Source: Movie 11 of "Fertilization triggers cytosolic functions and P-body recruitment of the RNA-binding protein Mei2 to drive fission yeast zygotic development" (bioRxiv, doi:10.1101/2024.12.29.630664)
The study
The authors use live imaging and genetics in mating Schizosaccharomyces pombe, where P (h+) and M (h-) gametes fuse into zygotes, to test what Mei2 and its regulators do in different cell compartments.

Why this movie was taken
To test how Mei2 affects an mRNA it is attached to. All cells shown are labelled with an artificial gene: the zygote-specific mei3 promoter driving sfGFP, with PP7 stem loops in the mRNA. Mei2 fused to the PP7 domain binds these loops; untagged Mei2 is not tethered. Each row has brightfield (left) and sfGFP (right, grey; reports protein made from the reporter). A: untagged mei2 WT, mei2 deletion, mei2-PP7. B: h+ cells with untagged mei2 WT crossed to h- cells with mei2-PP7, either WT, F644A (RRM3 domain mutant) or F239A (RRM1 domain mutant). C: mei3 deletion (top two rows) or mei3 WT (bottom two), each with untagged mei2 or mei2-PP7. Nitrogen-free medium, about 25°C. Clock in hr:min, 00:00 to about 10:00, 61 frames, so about 10 min apart. Scale bars 2 µm.

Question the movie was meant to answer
In which genotypes, which cells and when does sfGFP signal change, and how do the rows compare?

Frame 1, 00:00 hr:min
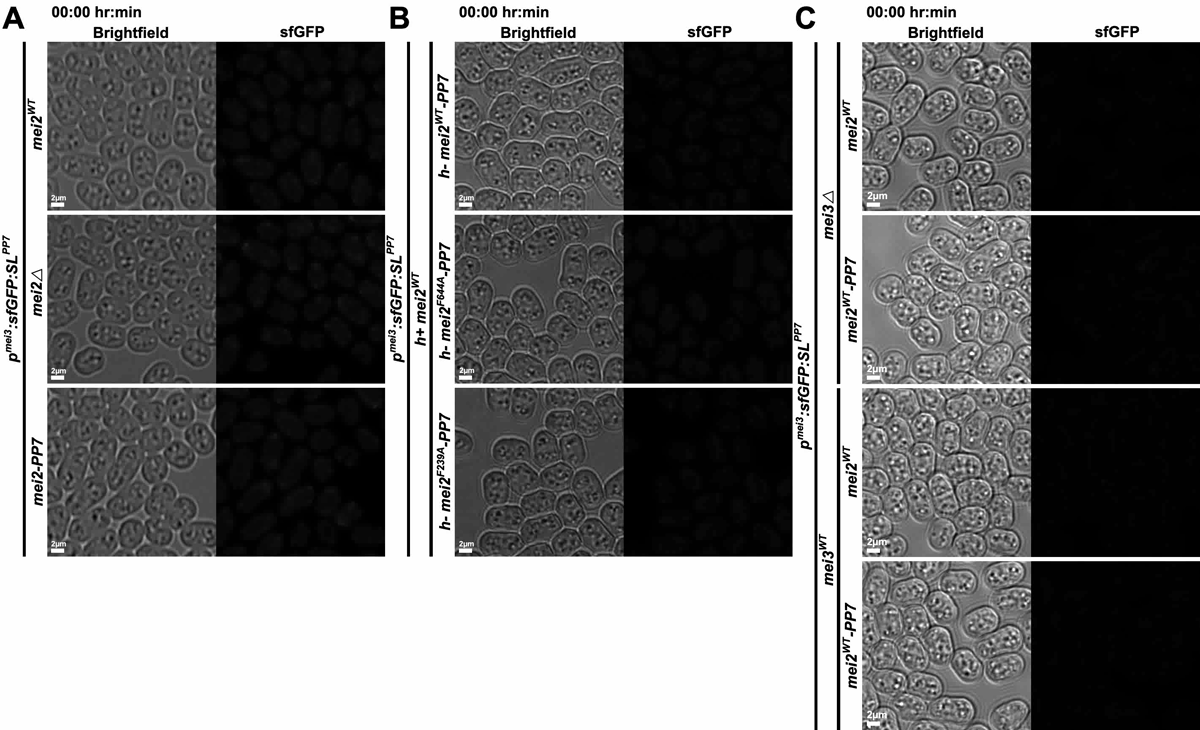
These are starved fission yeast gametes, in which mating is coupled to the choice of meiosis. Nitrogen loss arrests cells in G1 and makes them fertile. P and M partners then exchange pheromones, grow toward each other and fuse. From other work, fusion unites the P-derived homeodomain protein Pi with the M-derived peptide Mi, and this pair switches on mei3. Mei3 then inhibits the kinase Pat1, releasing the RNA-binding protein Mei2 to drive meiosis and block further mating.

Here the mei3 promoter drives sfGFP, so signal should appear only after fusion. Because the mRNA carries PP7 loops, Mei2-PP7 is held on the transcript, and sfGFP output reports whether bound Mei2 raises or lowers expression. The RRM mutants ask which RNA-binding domain this needs, and mei3 deletion asks whether Mei2 must first be freed from Pat1.

At time zero the cells in every row are mostly short, rounded and separate, as expected of starved gametes, with no clear zygotes. The promoter appears off in all genotypes: cells in A and B show only a faint, even glow, probably autofluorescence, and those in C are essentially dark. Tethering therefore has little or no reporter transcript to act on yet.

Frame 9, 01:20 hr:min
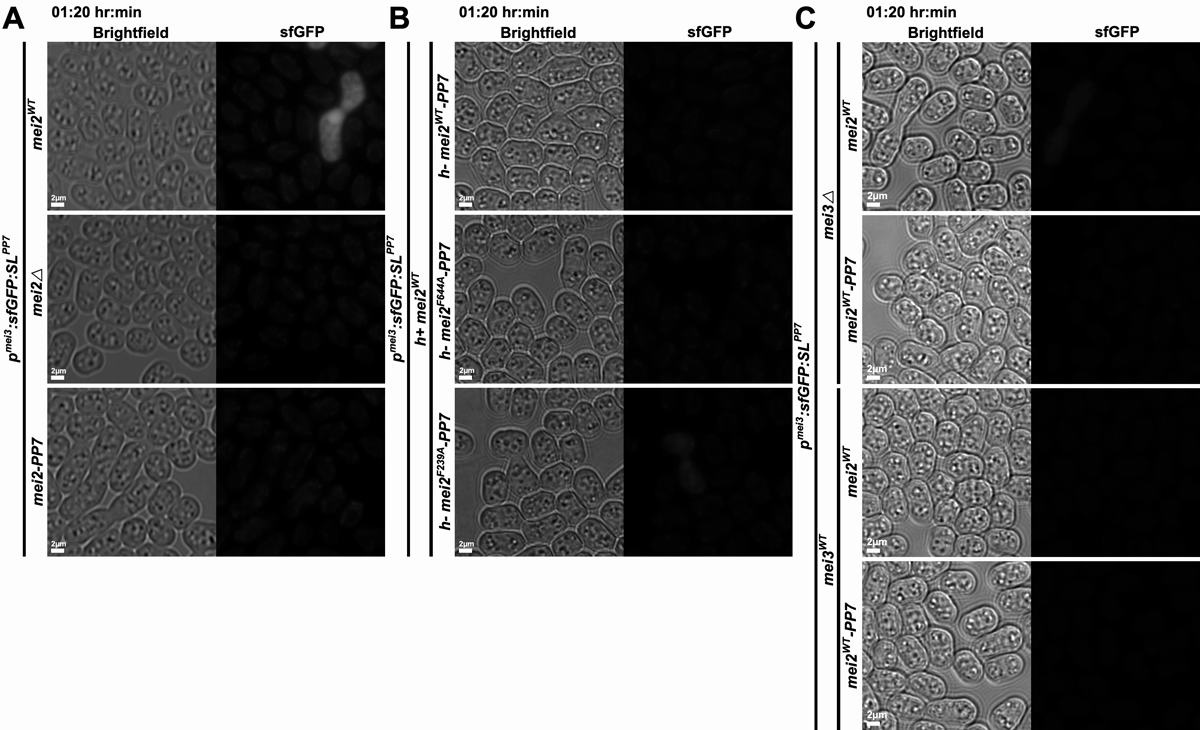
The first partners have fused, and their zygotes have begun making sfGFP, as expected once Pi and Mi meet in a shared cytoplasm and switch on the mei3 promoter. With untagged mei2 WT in A, a two-lobed zygote is at background at 00:50, faint at 01:00, strongly labelled by 01:10 and little changed at 01:20. The promoter thus goes from silent to strong output within about 20 minutes. sfGFP fills both former partners, while surrounding gametes stay at background.

From 01:00 a weaker signal appears in an elongated, fused pair in the mei3 deletion with untagged mei2. The promoter therefore fires without Mei3, which fits Mei3 acting downstream of Pi-Mi. In the F239A cross, one pair is also faintly labelled at 01:20, so tethering this RRM1 mutant does not prevent expression.

All rows with tethered wild-type Mei2 remain dark. In the mei2-PP7 row of A this already means something: two pairs are joined by open necks by 01:20 yet glow no more than gametes, a first hint that bound Mei2 holds output back. Elsewhere fusion is not yet clear, so darkness could still reflect later mating.

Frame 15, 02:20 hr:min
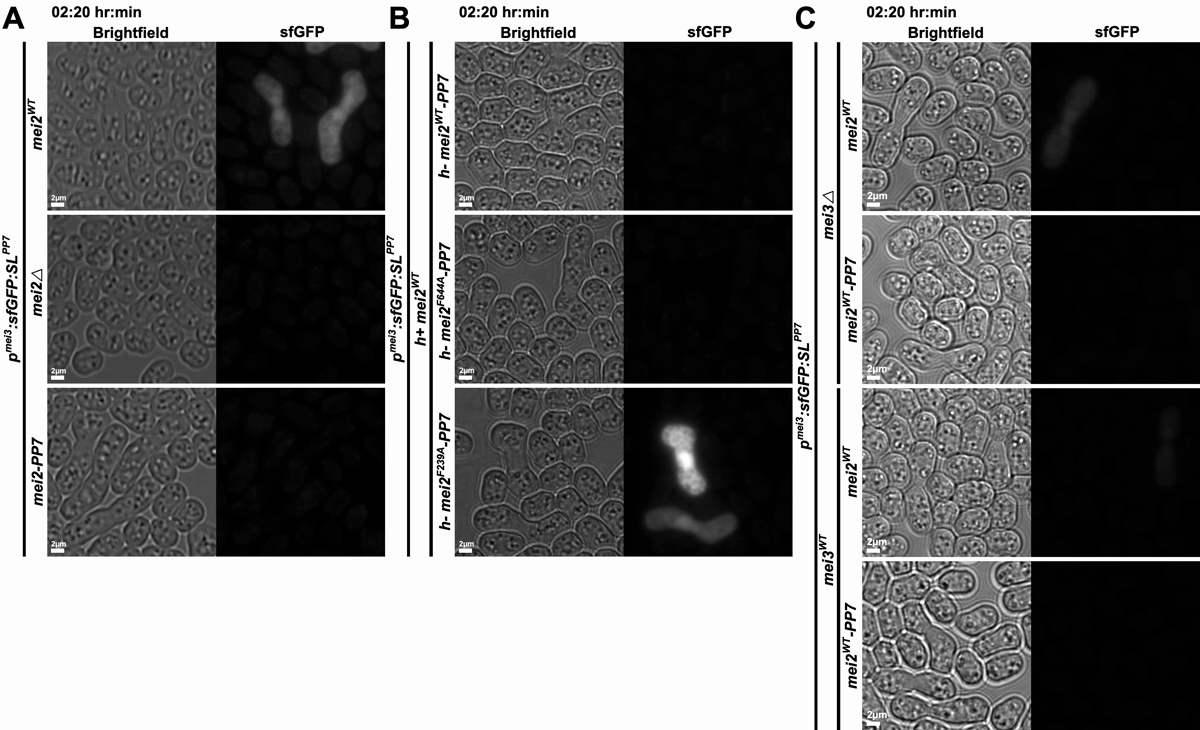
Zygotes of the F239A cross are now producing sfGFP strongly. The first pair brightens steadily through the hour, and a second is faint by about 01:50 and then rises too. Mei2 tethered through the RRM1 mutant therefore permits sustained output. In the first zygote, signal concentrates near the neck between the former partners, probably because free sfGFP enters nuclei that have met there for karyogamy, though no nuclear marker confirms this.

Untagged mei2 WT also adds zygotes: another is clearly labelled in A by 02:10, and a faint pair emerges in the mei3 WT row of C by 02:20. The mei3 deletion zygote with untagged Mei2 brightens slowly, confirming induction without Mei3.

Tethered wild-type Mei2 keeps Mei3-positive zygotes dark, although fused pairs are now visible in each of those rows: three in A by 01:40, one in B by 02:00 and several in C by 02:20. Late mating no longer explains the darkness, so repression is the stronger reading. Without Mei3, tethered fused pairs show at most a trace of signal. One elongated F644A pair has just joined and is dark, too early to judge; mei2 deletion shows no clear fusion.

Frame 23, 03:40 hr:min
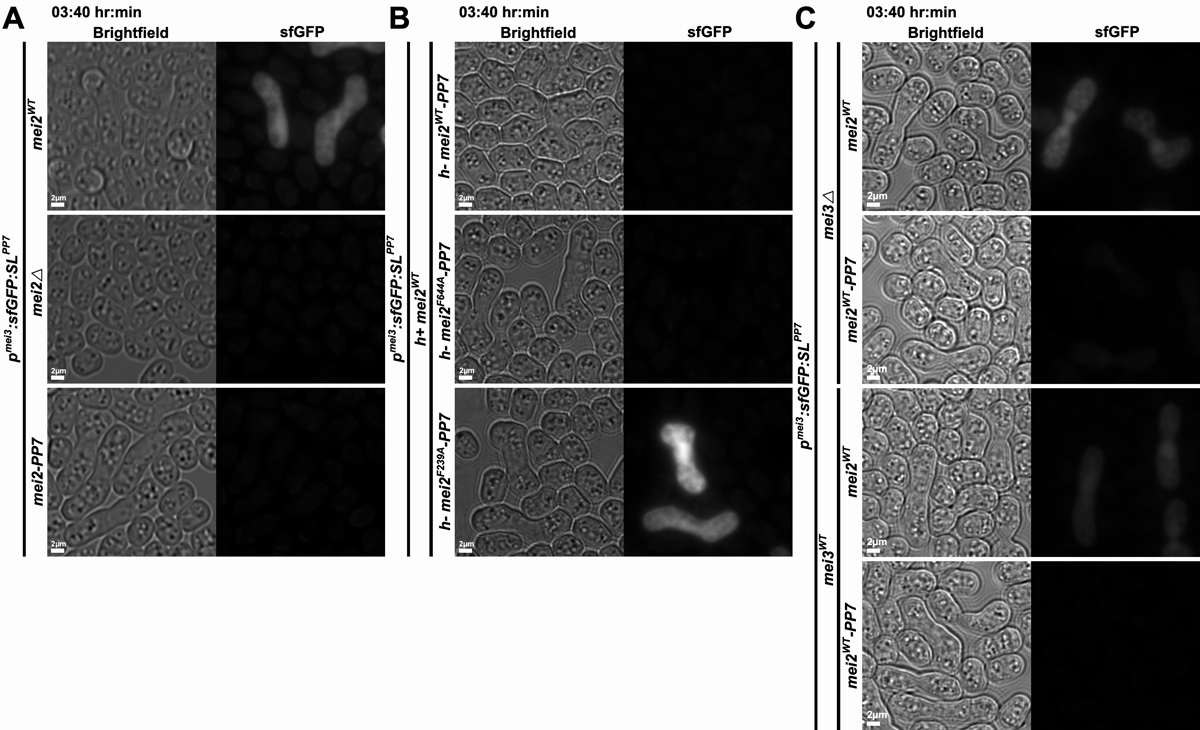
Untagged Mei2 continues to permit reporter output with or without Mei3, and a low level now escapes repression where tethered wild-type Mei2 lacks Mei3. In the mei3 deletion with untagged Mei2, a second zygote becomes faint around 02:40 and brightens steadily while the first keeps rising. In mei3 WT, another zygote appears over the same period, and both jump to their full level within about half an hour, faster than without Mei3; that row's one-frame blackout at 03:30 is a focus loss.

With Mei2-PP7, fused pairs lacking Mei3 pass from a trace at 02:30 to visible by about 03:00, and a third pair follows at 03:10. All stay far dimmer than their untagged counterparts, so their promoter is active and bound Mei2 probably cuts output. Three fused mei3 WT tethered pairs remain dark, so Mei3 may strengthen repression, perhaps by relieving Pat1 inhibition of Mei2.

The second F239A zygote brightens while the first levels off, so RRM1 seems to be needed for repression. F644A stays dark in an elongated fused pair, and two more pairs fuse beside each other by 03:30-03:50, tentatively suggesting RRM3 is dispensable.

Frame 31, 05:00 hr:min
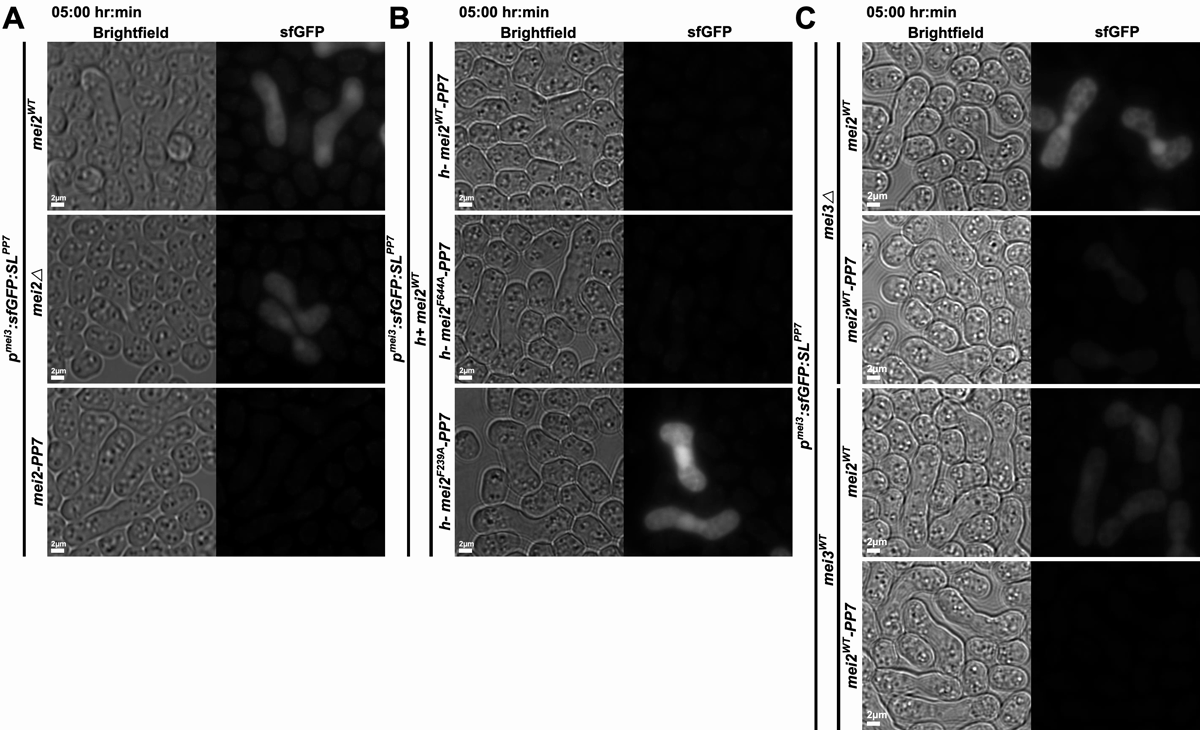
The first mei2 WT zygote in A enters meiotic division. Its single brighter patch, probably the fused nucleus holding free sfGFP, sits near mid-zygote until 04:30; by 04:40 two patches occupy opposite ends, as expected when meiosis I separates homologues. No nuclear marker is present, but the pattern is specific and comes about 3.5 hours after induction.

Zygotes lacking Mei2 switch on the reporter, so the mei3 promoter does not need Mei2. In mei2 deletion, one pair is faint at 04:10 and a neighbouring pair by 04:30, both reaching clear signal. The row's earlier darkness therefore reflected late fusion.

By contrast, fused mei2-PP7 pairs with Mei3 stay dark and those lacking Mei3 gain only slightly, while mei3 deletion zygotes with untagged Mei2 keep brightening. Tethered Mei2 therefore appears to repress actively, and partly without Mei3. In mei3 WT, untagged zygotes increase in number but have already begun to fade and are dimmer than their mei3 deletion counterparts.

Both F239A zygotes have started to dim, each with a bright patch near the neck. Two side-by-side F644A zygotes are only barely above their neighbours, consistent with RRM3 being dispensable.

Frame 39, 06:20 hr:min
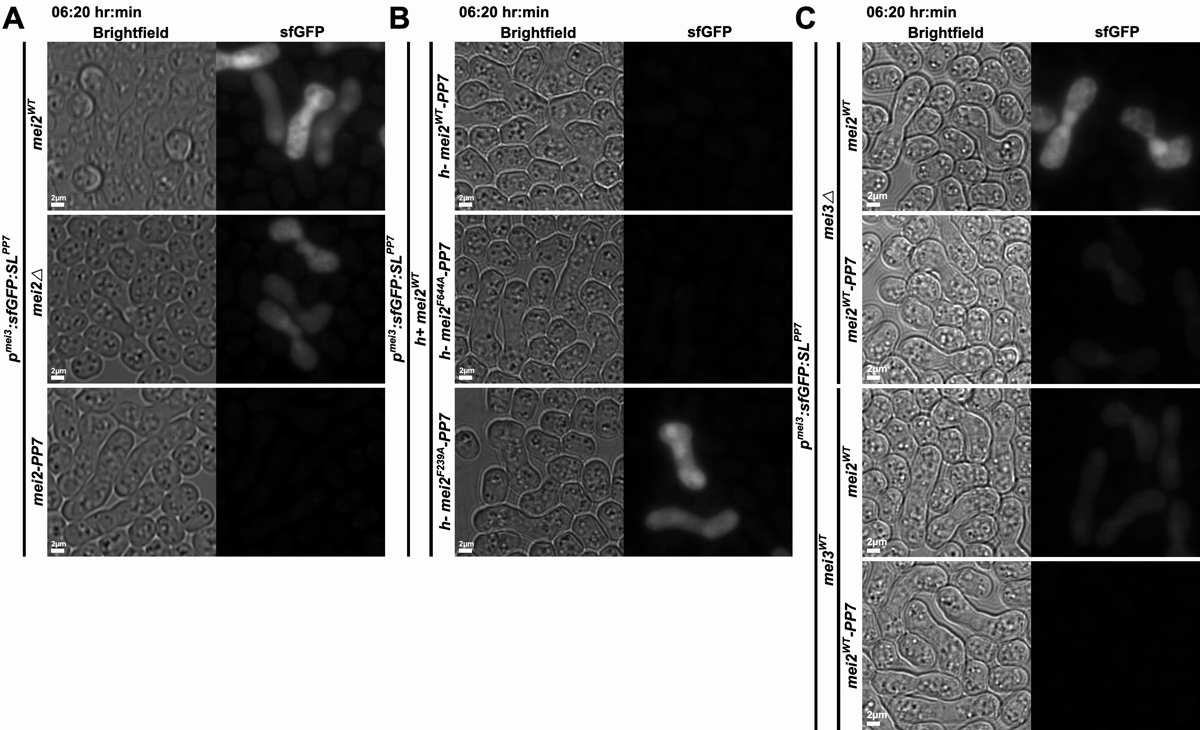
Meiotic divisions now spread through the older zygotes that can make sfGFP and have functional Mei2 and Mei3. In the first F239A zygote, the bright patch near the neck is replaced at 05:30 by one at each end, and the second zygote does the same by 05:50; two mei3 WT zygotes follow by 06:20. A's first mei2 WT zygote, which had two patches at 05:00, shows smaller, more numerous ones by about 06:00, probably meiosis II nuclei. The untagged Mei2 in the h+ partner can explain why F239A zygotes divide.

New zygotes still induce. With untagged mei2 WT in A, a pair is faint at 05:10, strongly labelled by 05:30 and peaks around 06:00 to 06:30, and a zygote at the field edge lights up equally fast after 05:30. Vacuoles in the new zygote probably exclude sfGFP, leaving dark spots. The two older zygotes dim, suggesting synthesis has slowed, although bleaching could contribute. A third mei2 deletion pair lights up by 05:30.

Mei3 deletion zygotes with untagged Mei2 brighten, their patch still single and near the neck. Tethered wild-type Mei2 keeps mei3 WT zygotes dark, and those lacking Mei3 faint with slow gain. F644A stays near background, so repression fits a need for RRM1 but not RRM3.

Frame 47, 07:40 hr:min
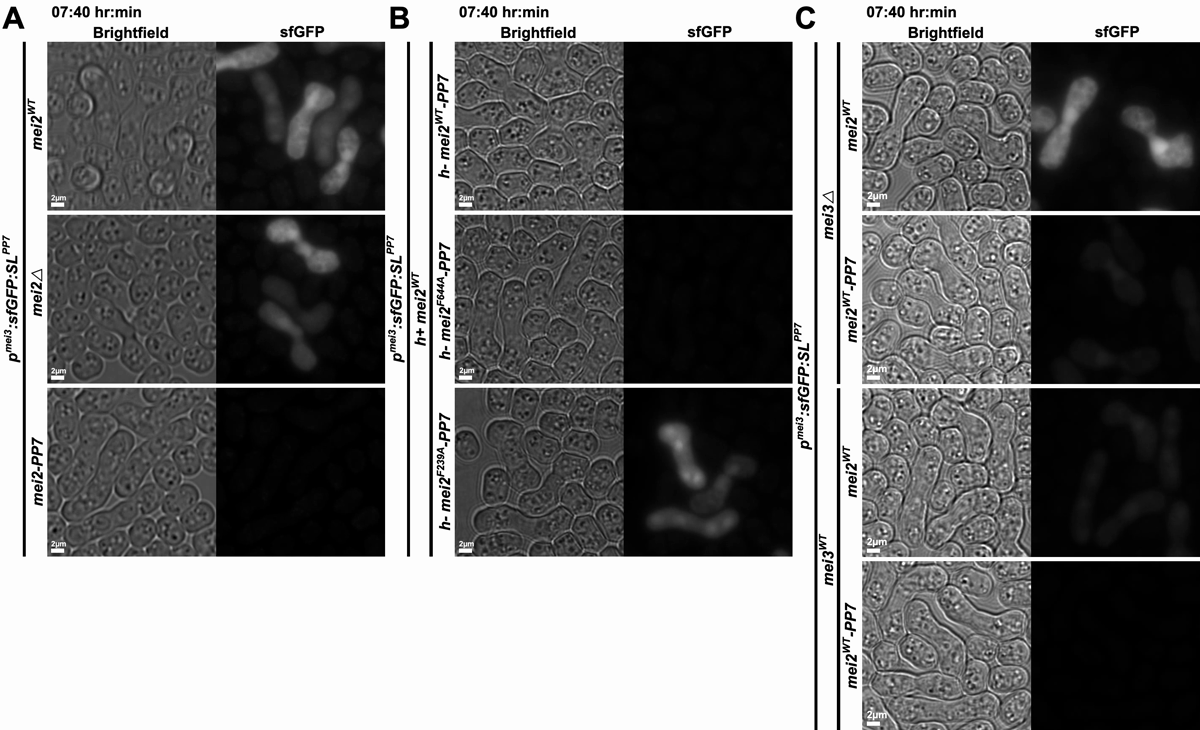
Meiosis II follows in the zygotes that divided earlier. The first F239A zygote shows four patches by about 07:00, the second by about 07:10, and one mei3 WT zygote passes from two patches to four by 07:30, as expected for four haploid nuclei. In other work nuclear fusion to meiosis II takes about 4.5 hours (PMC8061692), close to what is seen here from induction.

Late-fusing zygotes still switch on the reporter wherever repression is absent. With untagged mei2 WT in A, another pair goes from background at 07:10 to clear signal at 07:30. A third F239A zygote is faint at 07:20 and brightens, strengthening the case that Mei2 tethered through this mutant permits expression.

Zygotes with Mei2 and Mei3 dim after their peak, probably because synthesis stops as meiosis proceeds, although bleaching could contribute. Mei3 deletion zygotes hold or gain sfGFP. Mei2 deletion zygotes vary: the third pair nearly doubles and the second gains, but the first fades. One mei3 deletion lobe grows broader and square-ended from about 06:20, with no third cell seen joining, so it still grows instead of committing to meiosis.

Tethered wild-type Mei2 still keeps Mei3-positive zygotes dark and mei3 deletion zygotes faint; F644A stays near background.

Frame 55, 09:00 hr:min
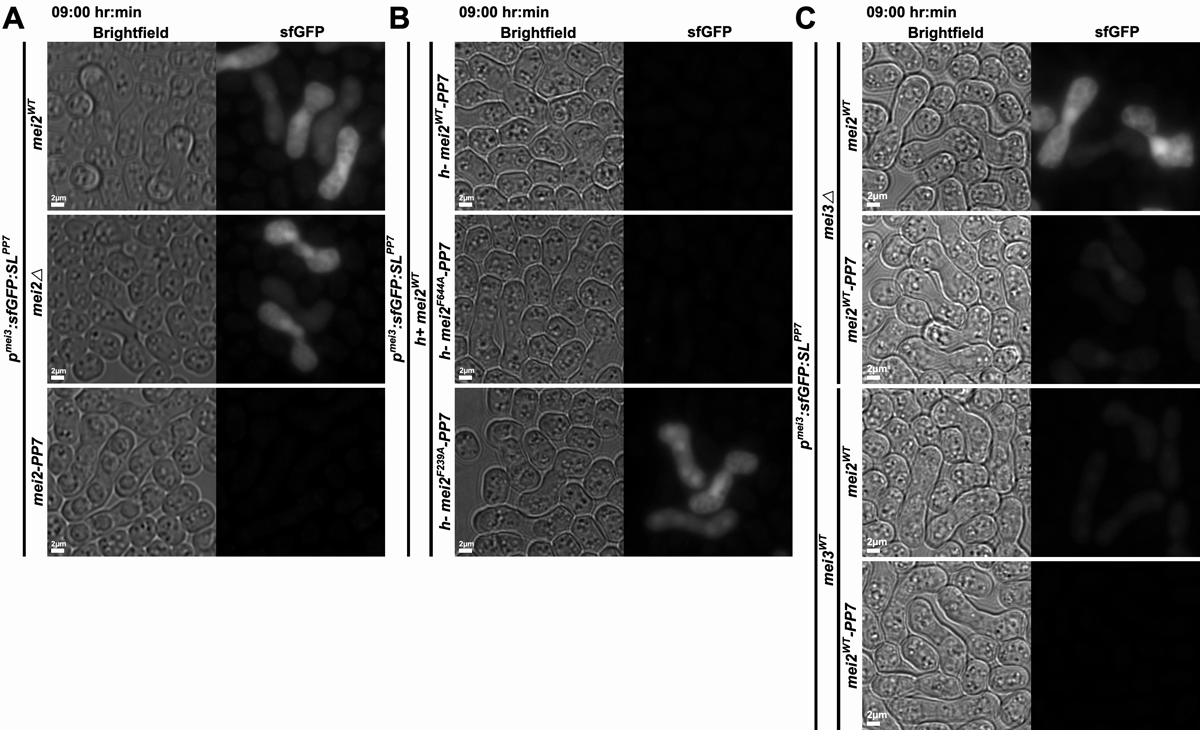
Zygotes with tethered Mei2 now form spores while their reporter stays dark. In the mei2-PP7 row of A, rounded walls appear inside the fused cells from about 07:50 and are distinct by 09:00, several per zygote. Similar outlines form in B's tethered wild-type row by about 08:30 and begin in the elongated F644A zygote. These cells have therefore fused and completed meiosis, so silence cannot mean failed mating or arrest. In A it also suggests Mei2-PP7 can drive meiosis; in B the untagged h+ Mei2 could do so. The first F239A zygote starts sporulating by 09:00.

Late zygotes still fill with sfGFP where Mei2 is not tethered or carries the RRM1 mutation. In A, the newest mei2 WT zygote brightens to about 08:20. Its patch of stronger signal, probably the nucleus, shifts along the cell, and its neck widens modestly. Mei3 deletion zygotes keep their sfGFP, two mei2 deletion pairs hold or gain, and neither genotype shows spores.

The third F239A zygote climbs to match its neighbours as the first dims, so loss of RRM1 function relieves repression in three successive zygotes. A further, very faint zygote appears in the mei3 deletion with untagged Mei2. Tethered zygotes lacking Mei3 stay faint, so repression persists hours after fusion.

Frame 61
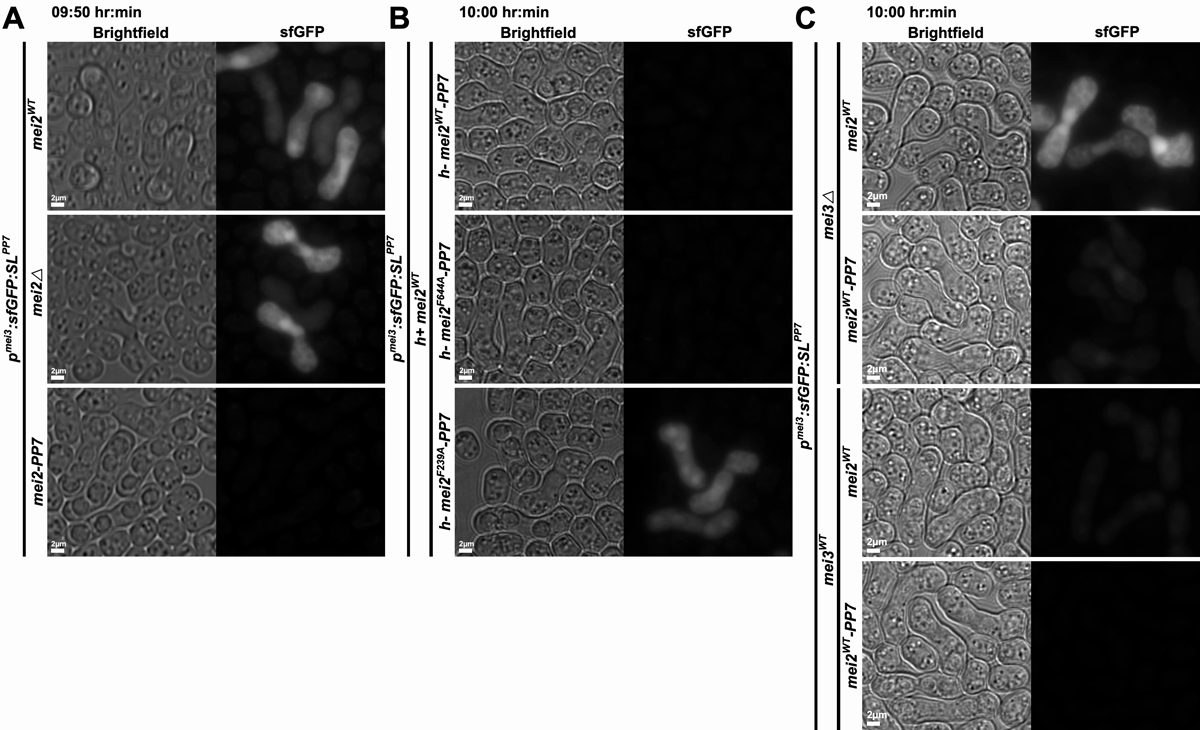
Spores now fill zygotes in nearly every row with Mei3 and functional Mei2, whatever the reporter does. Round walls are clear in A's mei2-PP7 row, in B's tethered wild-type zygotes, in the elongated F644A zygote, in the two older F239A zygotes and in older mei3 WT zygotes, with one starting in the tethered mei3 WT row. None appear in the mei2 deletion or either mei3 deletion row. Reporter silence therefore goes with completed meiosis as readily as reporter expression does. Panel A ends at 09:50.

In A, the mei2 WT zygote that peaked after 06:00 keeps a single patch near mid-zygote until 09:20, then shows one at each end by 09:40, probably meiosis I about four hours after induction. A mei2 deletion zygote instead keeps one patch near the neck and still brightens. In the mei3 deletion with untagged Mei2, the faint late zygote becomes a clear, two-lobed pair by 10:00, so the Pi-Mi switch still works without Mei3.

F239A zygotes dim slowly, tethered zygotes lacking Mei3 remain faint, and wild-type Mei2-PP7 and F644A remain at or near background. Tethered Mei2 thus appears to repress its bound mRNA through RRM1. sfGFP alone cannot separate mRNA loss from blocked translation.

